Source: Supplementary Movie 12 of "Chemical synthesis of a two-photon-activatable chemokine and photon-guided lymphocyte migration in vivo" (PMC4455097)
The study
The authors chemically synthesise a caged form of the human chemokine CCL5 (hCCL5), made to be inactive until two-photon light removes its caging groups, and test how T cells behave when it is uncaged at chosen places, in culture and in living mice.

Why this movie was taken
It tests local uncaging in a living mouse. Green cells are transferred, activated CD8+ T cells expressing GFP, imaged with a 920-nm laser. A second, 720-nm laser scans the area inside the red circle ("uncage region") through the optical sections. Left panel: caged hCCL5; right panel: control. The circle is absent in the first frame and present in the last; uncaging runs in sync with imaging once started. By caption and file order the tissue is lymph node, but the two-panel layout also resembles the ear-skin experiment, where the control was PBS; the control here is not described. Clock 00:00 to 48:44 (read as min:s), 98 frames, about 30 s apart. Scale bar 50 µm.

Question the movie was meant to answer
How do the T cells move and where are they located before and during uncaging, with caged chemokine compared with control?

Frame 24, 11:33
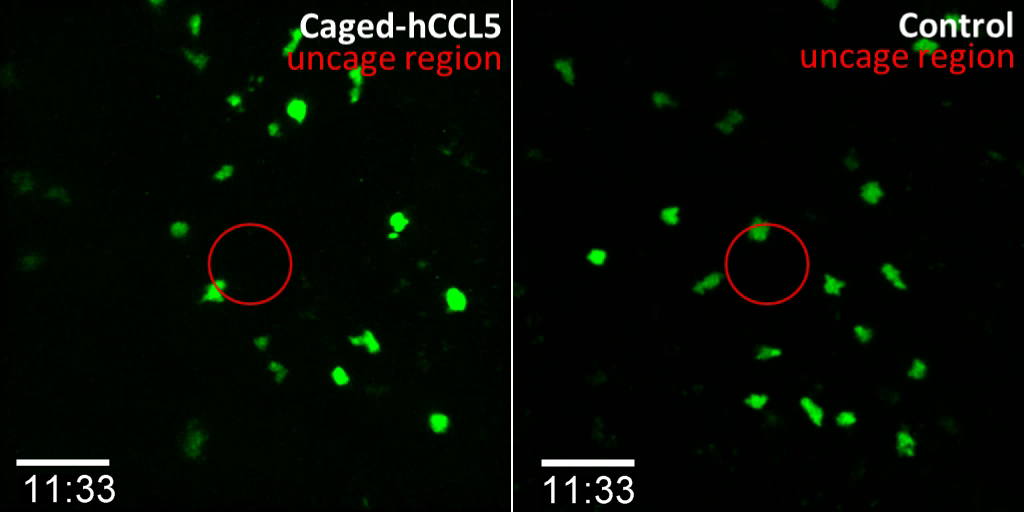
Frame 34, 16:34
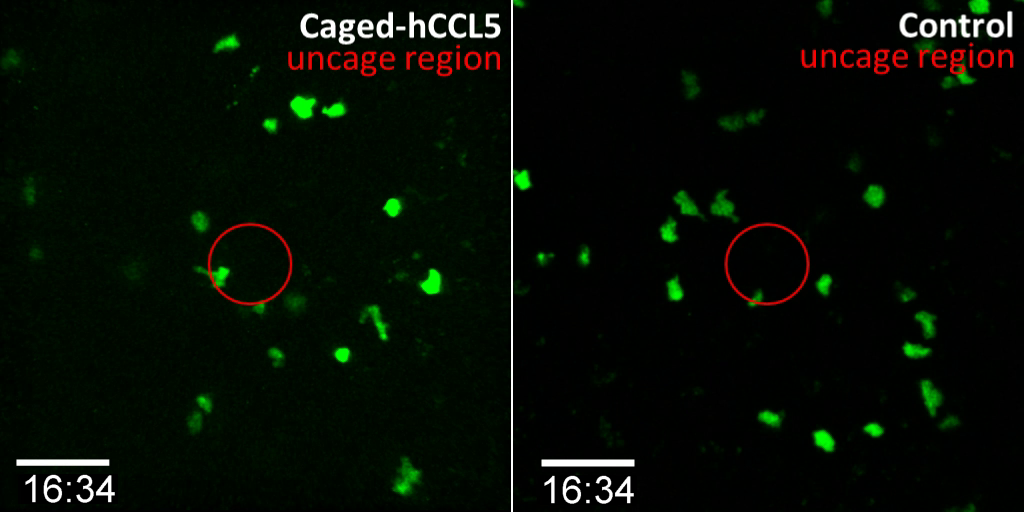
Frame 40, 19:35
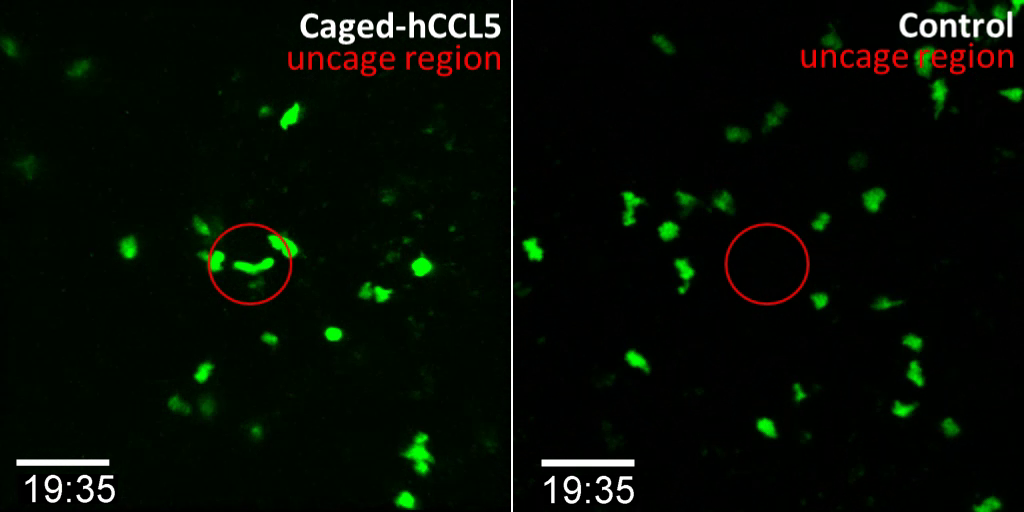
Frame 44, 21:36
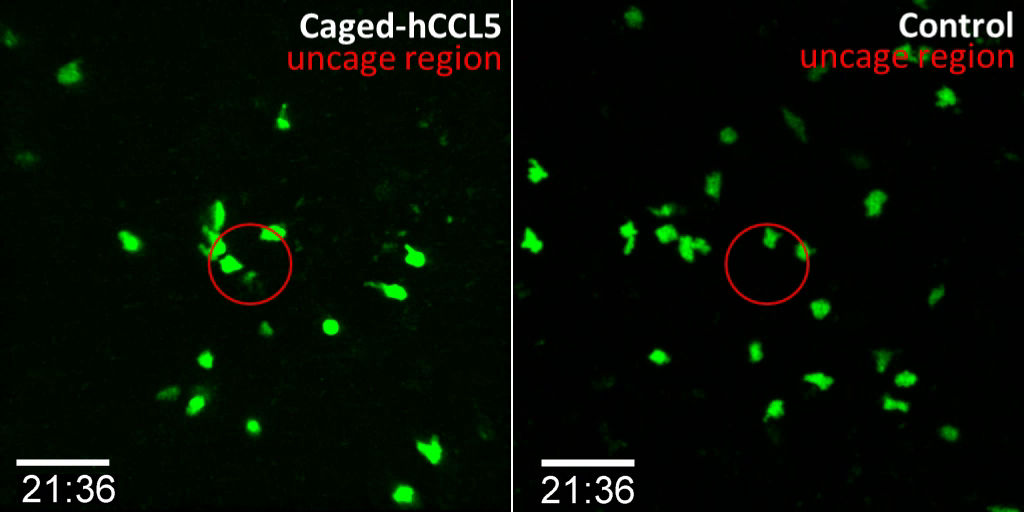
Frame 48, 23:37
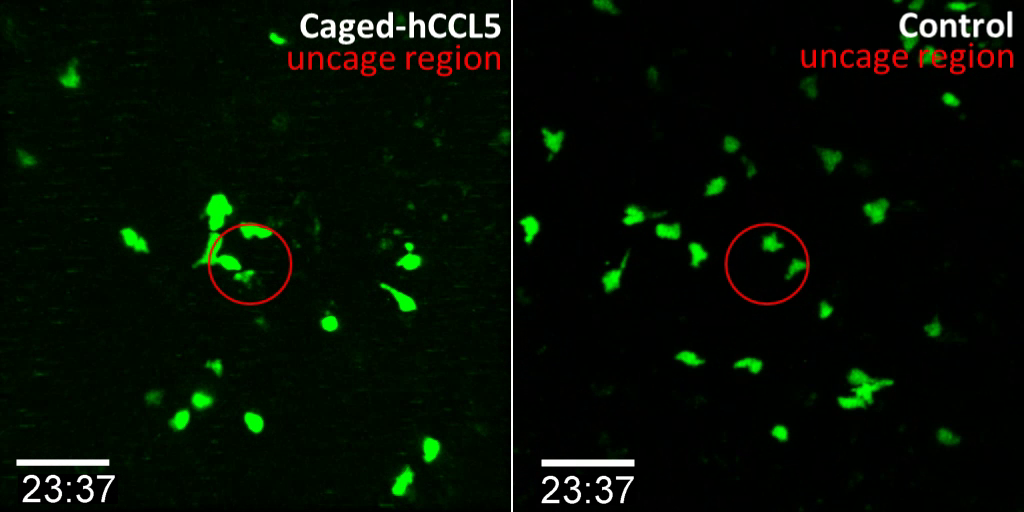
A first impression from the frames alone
The gathering at the region coincides with tissue sliding and a turnover of visible cells across the field, so some arrivals may come from depth. Seen: between about 15:04 and 22:06 the cells at the region appear or brighten (faint at its edge and inside, then bright by 18:05-19:35). In the same minutes the tissue slides about 10 µm, a long-lived bright cell above the region shrinks from view, and new cells brighten to the left and lower left, away from the region. Inference: the sampled depth may be changing across the field, bringing a pre-existing group into view. Part of the movement at the region does look like crawling, so the two explanations may both apply. This bears directly on the main recruitment reading.

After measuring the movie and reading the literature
Light-spot gathering coincides with a tissue shift
In one movie of a mouse lymph node, some T cells faded into view at the light-activated spot while the tissue slid about 12 µm; cells far from the spot faded in during the same minutes, so a shift in viewing depth and real movement of cells probably both contribute, and this movie cannot separate them.

The first reader noted that cells appear at the uncaging region while the tissue slides and visible cells change, and suspected a change of sampled depth. The observation is confirmed. The interpretation is partly supported, and two limits come first: no z-stack exists to measure depth, and the test for guided motion during the gathering was null.

The caged field slides about 12 µm between frames 31 and 45, in jolts at frames 28-29 and 34-37; the control drifts smoothly. Fixed background also changes: after drift correction, texture before and after correlates 0.12, against 0.38 in control. Two of three patches followed at the region fade in, one about 24-fold. Elsewhere, 3 of 8 new tracks farther than 36 µm from the centre also fade in at least 6-fold, starting at frames 36-39; in control this happens in 1 of 21. A partly axial jolt explains these best. That is inference.

A depth change alone does not explain the pattern well. Of 12 cells tracked across the event, 10 stay within 2-fold in brightness. New GFP area covers 5.2% near the region and 0.28% far away for frame 32 to 40, and the region stays crowded afterwards (percentile 0.94-0.97). Soon after uncaging, 7 of 8 tracked cells move toward the region in tissue coordinates, against 2 of 9 in control.

Several measurements weaken the migration reading. In frames 32-50 the chemotactic index is 0.19 ± 0.20 against 0.12 ± 0.14 in control. Over half of one arrival's approach (6.7 of 11.7 µm) is tissue carried through the laboratory-fixed circle, and the other gained only 0.4 µm. The control site once had a similar burst of new area, and the new-area test does not detect the obvious gathering in Movie 10. This is one caged and one control recording.

I therefore put both causes together at 0.6, depth alone 0.2, migration alone 0.15, chance 0.05. The paper already reports that cells entered from above and below the stack and reads it as migration. It shows stills only for this experiment, its Methods give no drift correction, and its supplement does not cover it. Drift that imitates directed migration is well described (PMC4334969). What remains is a caveat for this movie: full stacks with drift correction would be needed before counting recruited cells. Separately, the caged row of Figure 4f is vertically mirrored relative to the movie.

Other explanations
(1) Depth change alone reveals a pre-existing group: about 0.2. For: turnover and far fade-ins at the jolt. Against: most tracked cells (10 of 12) stay within 2-fold, new area is concentrated near the region, cells later change shape and move. (2) Migration alone, no material depth change: about 0.15. For: 7 of 8 early tracks toward the region, the paper's own reading. Against: far fade-ins, texture turnover, null index in frames 32-50. (3) Chance: about 0.05. The control site had a burst of similar size (4.25% near, 0.87% far, frame 36 to 44; 94th percentile), and the caged site was only at the 91st-95th percentile of discs and at 0.885 occupancy in frames 1-7. But control occupancy was not sustained. (4) Gain or display change: small contributor only; background rises 2 to 13, while 10 of 12 cells are steady.
Lateral carriage through a laboratory-fixed circle is a measured part of every reading, not a rival for the brightening.

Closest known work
Nearest: PMC4455097 (opened), the same movie; it reports arrival from above or below the stack, read as migration. Left as new: only the measured coincidence with a tissue jolt and background turnover, and the share of approach due to carriage. PMC4334969 (opened): CD8+ T cells in lymph node, drift can imitate directed migration, corrected with autofluorescent particles, and cells soon leave shallow volumes; same artefact class, no uncaging. PMC7187339 (opened): review of motion artefacts including axial ones; no chemokine uncaging. PMC7051981: seen in a search listing only, not opened.

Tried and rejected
My first claim that neighbours did not change and the arrivals therefore mainly migrated: withdrawn as too wide; it rested on 2 chosen cells, and far cells also fade in. Turnover special to the caged panel by birth count: rejected, far births in frames 32-50 are 10 caged and 23 control. Speck counts as a depth marker: not used, inflated by background and streaks. Long tracks inside the chain: not used for identity, they merge and split. New-area test in Movies 10 and 11: at most the 87th percentile in caged panels, including Movie 10 where gathering is obvious by eye. It therefore misses a visible case, is uninformative there, and its small excess in Movie 12 deserves limited weight.

